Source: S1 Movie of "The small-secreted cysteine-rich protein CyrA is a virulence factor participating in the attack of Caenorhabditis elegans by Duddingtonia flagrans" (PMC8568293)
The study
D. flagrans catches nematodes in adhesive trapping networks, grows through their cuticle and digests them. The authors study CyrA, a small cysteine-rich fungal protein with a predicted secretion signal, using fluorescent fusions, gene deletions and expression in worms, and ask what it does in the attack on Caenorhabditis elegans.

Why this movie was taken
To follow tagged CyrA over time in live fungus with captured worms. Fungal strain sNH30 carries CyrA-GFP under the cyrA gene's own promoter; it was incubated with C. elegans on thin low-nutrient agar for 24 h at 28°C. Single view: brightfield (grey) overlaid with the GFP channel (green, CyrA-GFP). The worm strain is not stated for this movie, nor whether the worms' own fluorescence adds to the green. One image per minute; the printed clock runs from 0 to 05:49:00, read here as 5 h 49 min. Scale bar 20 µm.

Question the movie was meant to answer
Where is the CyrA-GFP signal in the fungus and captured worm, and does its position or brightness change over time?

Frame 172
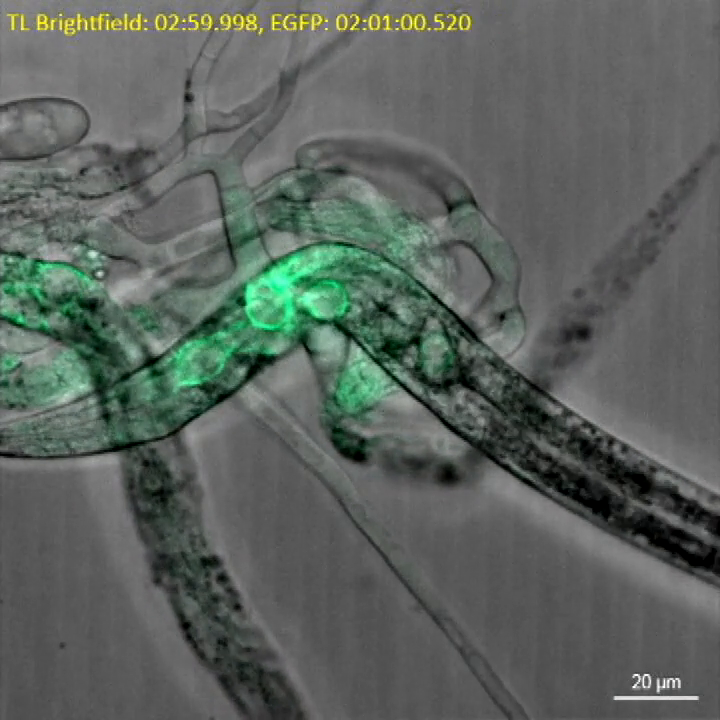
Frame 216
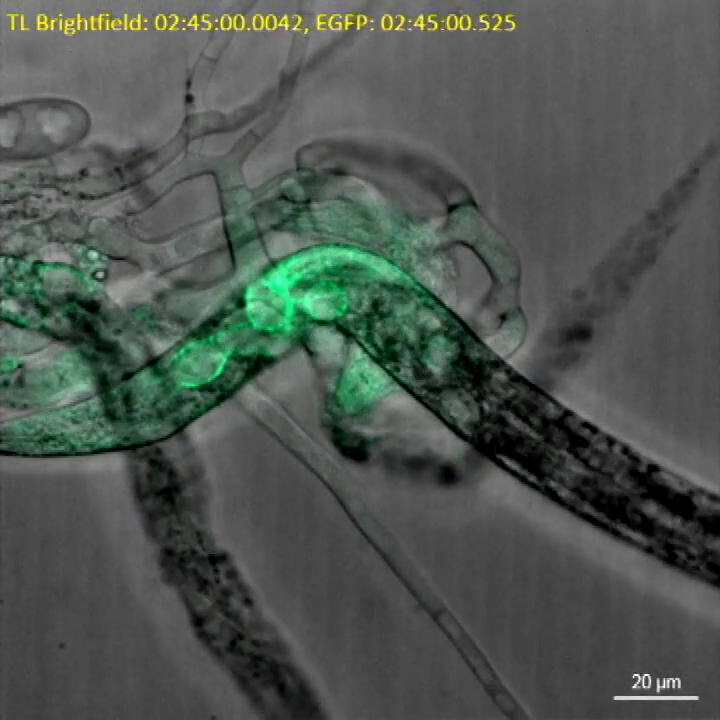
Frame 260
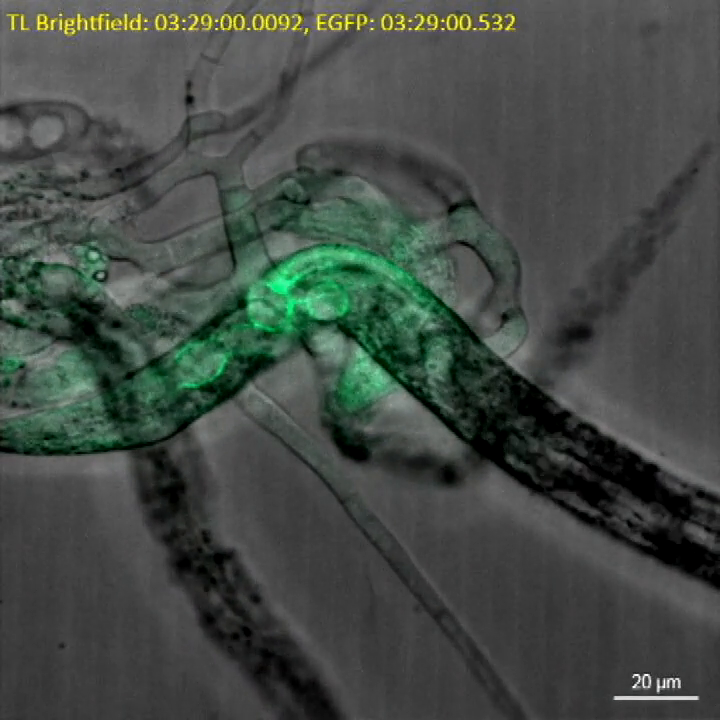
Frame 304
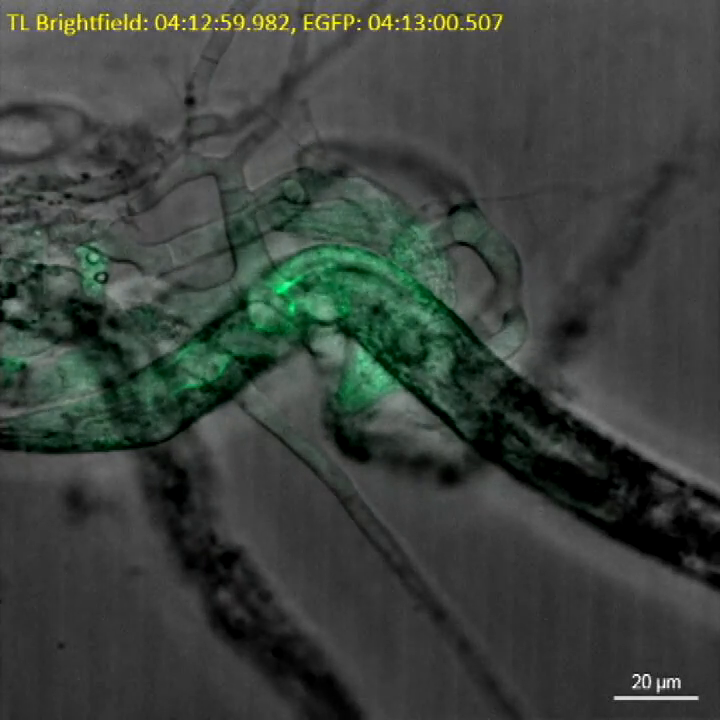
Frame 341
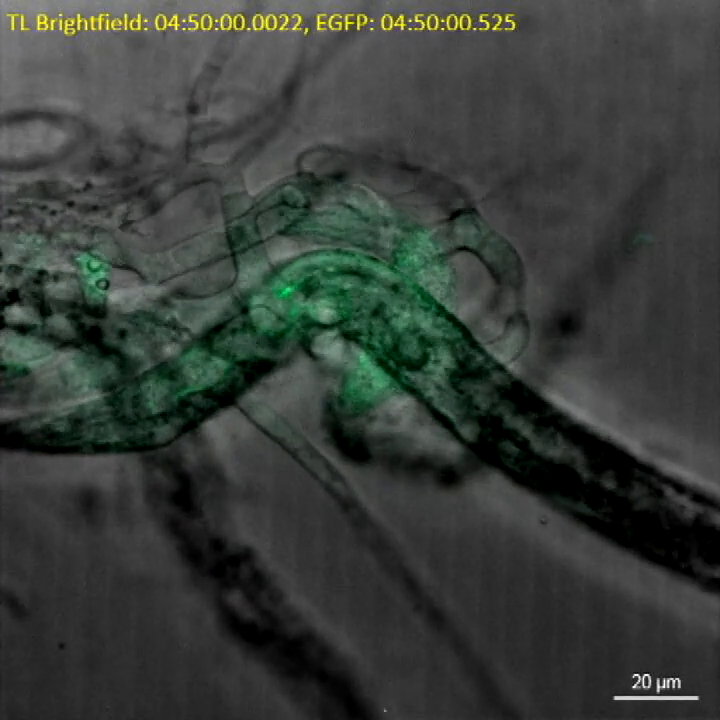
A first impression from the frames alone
Diffuse signal fills the head and bend but stays confined for hours. Seen: diffuse fluorescence fills the head and bend from about frame 172 and is still largely limited to them at frames 230-341, while the free part just beyond the bend stays dark and collapses into opaque clumps. Established: a small soluble protein in an open, fluid-filled cavity should spread much farther than this over hours. Inference: the signal may be bound to tissue, held in fine hyphae, blocked by collapsed tissue at the bend, destroyed or masked by dark gut contents, or be autofluorescence of locally dying tissue. Tissue breakdown crosses the boundary while the fluorescence does not, so the digesting agent and the fluorescent material may travel differently.

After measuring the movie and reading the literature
Fungal protein glow stays near entry sites
In one captured worm, the glow of a tagged fungal protein creeps from its entry bulbs into the head and the neighbouring bend, then stays mostly there for about four hours, but whether the glow lies in worm tissue or inside growing fungal threads is not settled.

What is missing comes first. There is no untagged strain, inert secreted marker, hyphal wall stain or z-stack, so this movie cannot say whether the late glow lies in worm tissue or in fungal threads. Only one worm can be followed long enough to test confinement.

A worm caught by D. flagrans is pierced near its head, and tagged CyrA first lights round infection bulbs inside it. I removed the grey image by subtracting red from green and followed the signal along the body. From about frame 140 a graded plume leaves the main bulb along the outer edge of the bend, covering 38 um by frame 205, about 0.4 um per minute. Bend signal more than doubles between frames 128 and 230 and is still gaining as the bulb dims. The half-level point then stays about 50 um from the bulbs for roughly four hours. So the first reader's observation holds in this one worm.

It is not a sealed wall. A weak tail moves about 18 um between frames 230 and 290, and the edge-to-bend ratio rises from 0.18 to 0.39. Black pixels lose green and weak signal is clipped and bleached, which sharpens the edge. At matched brightfield brightness a more than fivefold contrast remains at frame 230.

Other movies narrow the claim. S3, with a red tag, repeats the bulb-first filling of head and bend, but signal passes the bend by 95 minutes. In confocal Fig 3A red signal runs through a long stretch of worm. Neither supports a fixed stop. S4, lacking exoA, gave a result against my earlier reading: red bands grow from the entry site along what look like trophic hyphae, while regions off the bands stay flat. Hyphae can therefore carry this signal, at least in that mutant. None of S2-S4 lasts long enough to test confinement.

I now favour signal carried in or beside hyphae (0.45) over retention in host tissue or by a plug (0.3). The front's pace is near that of invasive hyphae in a relative, 0.7 um per minute. Against this, the plume lacks a clear tip, and the paper says no fusion protein surrounds later hyphae.

The claim that digestion and CyrA travel differently is not shown. The free part really darkens, but ordinary death could do that.

The paper reports lasting bulb signal, and its 140-minute panel shows the plume without comment. I found no report of the spread or its limit. The result is a modest one-worm observation.

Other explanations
1) Retention of secreted CyrA-GFP in host tissue, or a plug at the bend: FOR graded plume without tip, bulb loses while bend gains, S3 uniform filling, contour lies at the third bulb and start of dark gut; AGAINST growing tail, S3 passing the bend, Fig 3A red signal through a long stretch of worm, and the S4 hyphal bands. 0.3. 2) Dark gut masks GFP: partly true, sharpens the edge. Against full masking: at matched brightfield brightness edge 9.8 and far 0.5 vs bend 54.4 at frame 230; peripheral rim also falls, 78 to 23 at frame 260. Fluorescence shadowing in depth is not excluded. Sole cause 0.1, contributor 0.7. 3) Bleaching plus black-level clipping: the older neighbouring worm fades 25 to 0, so a faint tail may be hidden; cannot explain the rise of the bend. Sole cause 0.05. 4) Autofluorescence of dying tissue: no untagged control; reported death fluorescence is blue and intestinal (abstract); S3 is red. 0.07. 5) Late focus drift: edge already set by frame 200. 0.03.

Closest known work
Nearest: PMC8568293 (source, opened): bulb retention of the same protein in the same movie; what is left as new is only the slow spread out of the bulbs and its near-stationary limit, in one worm. PMC12377627 (TrsA, opened by passages): signal inside trophic hyphae in the worm in vesicle-like structures; different protein; supports the hyphal reading. PMC11237121 (NipA, opened by passages): CyrA in the bulb, NipA kept outside at the entry site; no spread inside the worm. PMC13679648 (opened by passages): invasive hyphae at 0.7 um/min in A. oligospora; no effector. PMC3720247 (abstract only): death fluorescence wave.

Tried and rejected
Corrected from my first version: I had written, by eye, that S4 shows no comparable filling. Measured, red bands grow inside the S4 worm; this counts against the tissue reading. Darkness alone as cause: rejected. Bulb haze: rejected. Linear vs diffusive front: undecided. S2 grid map: some cells rise, but overlapping trap glow and movement confound it. Clump flow by cross-correlation: -0.01 to -0.18 um/min in the free part, unvalidated, not used. That digestion and CyrA travel differently: not shown; untagged enzymes are unseen and collapse may be ordinary death.

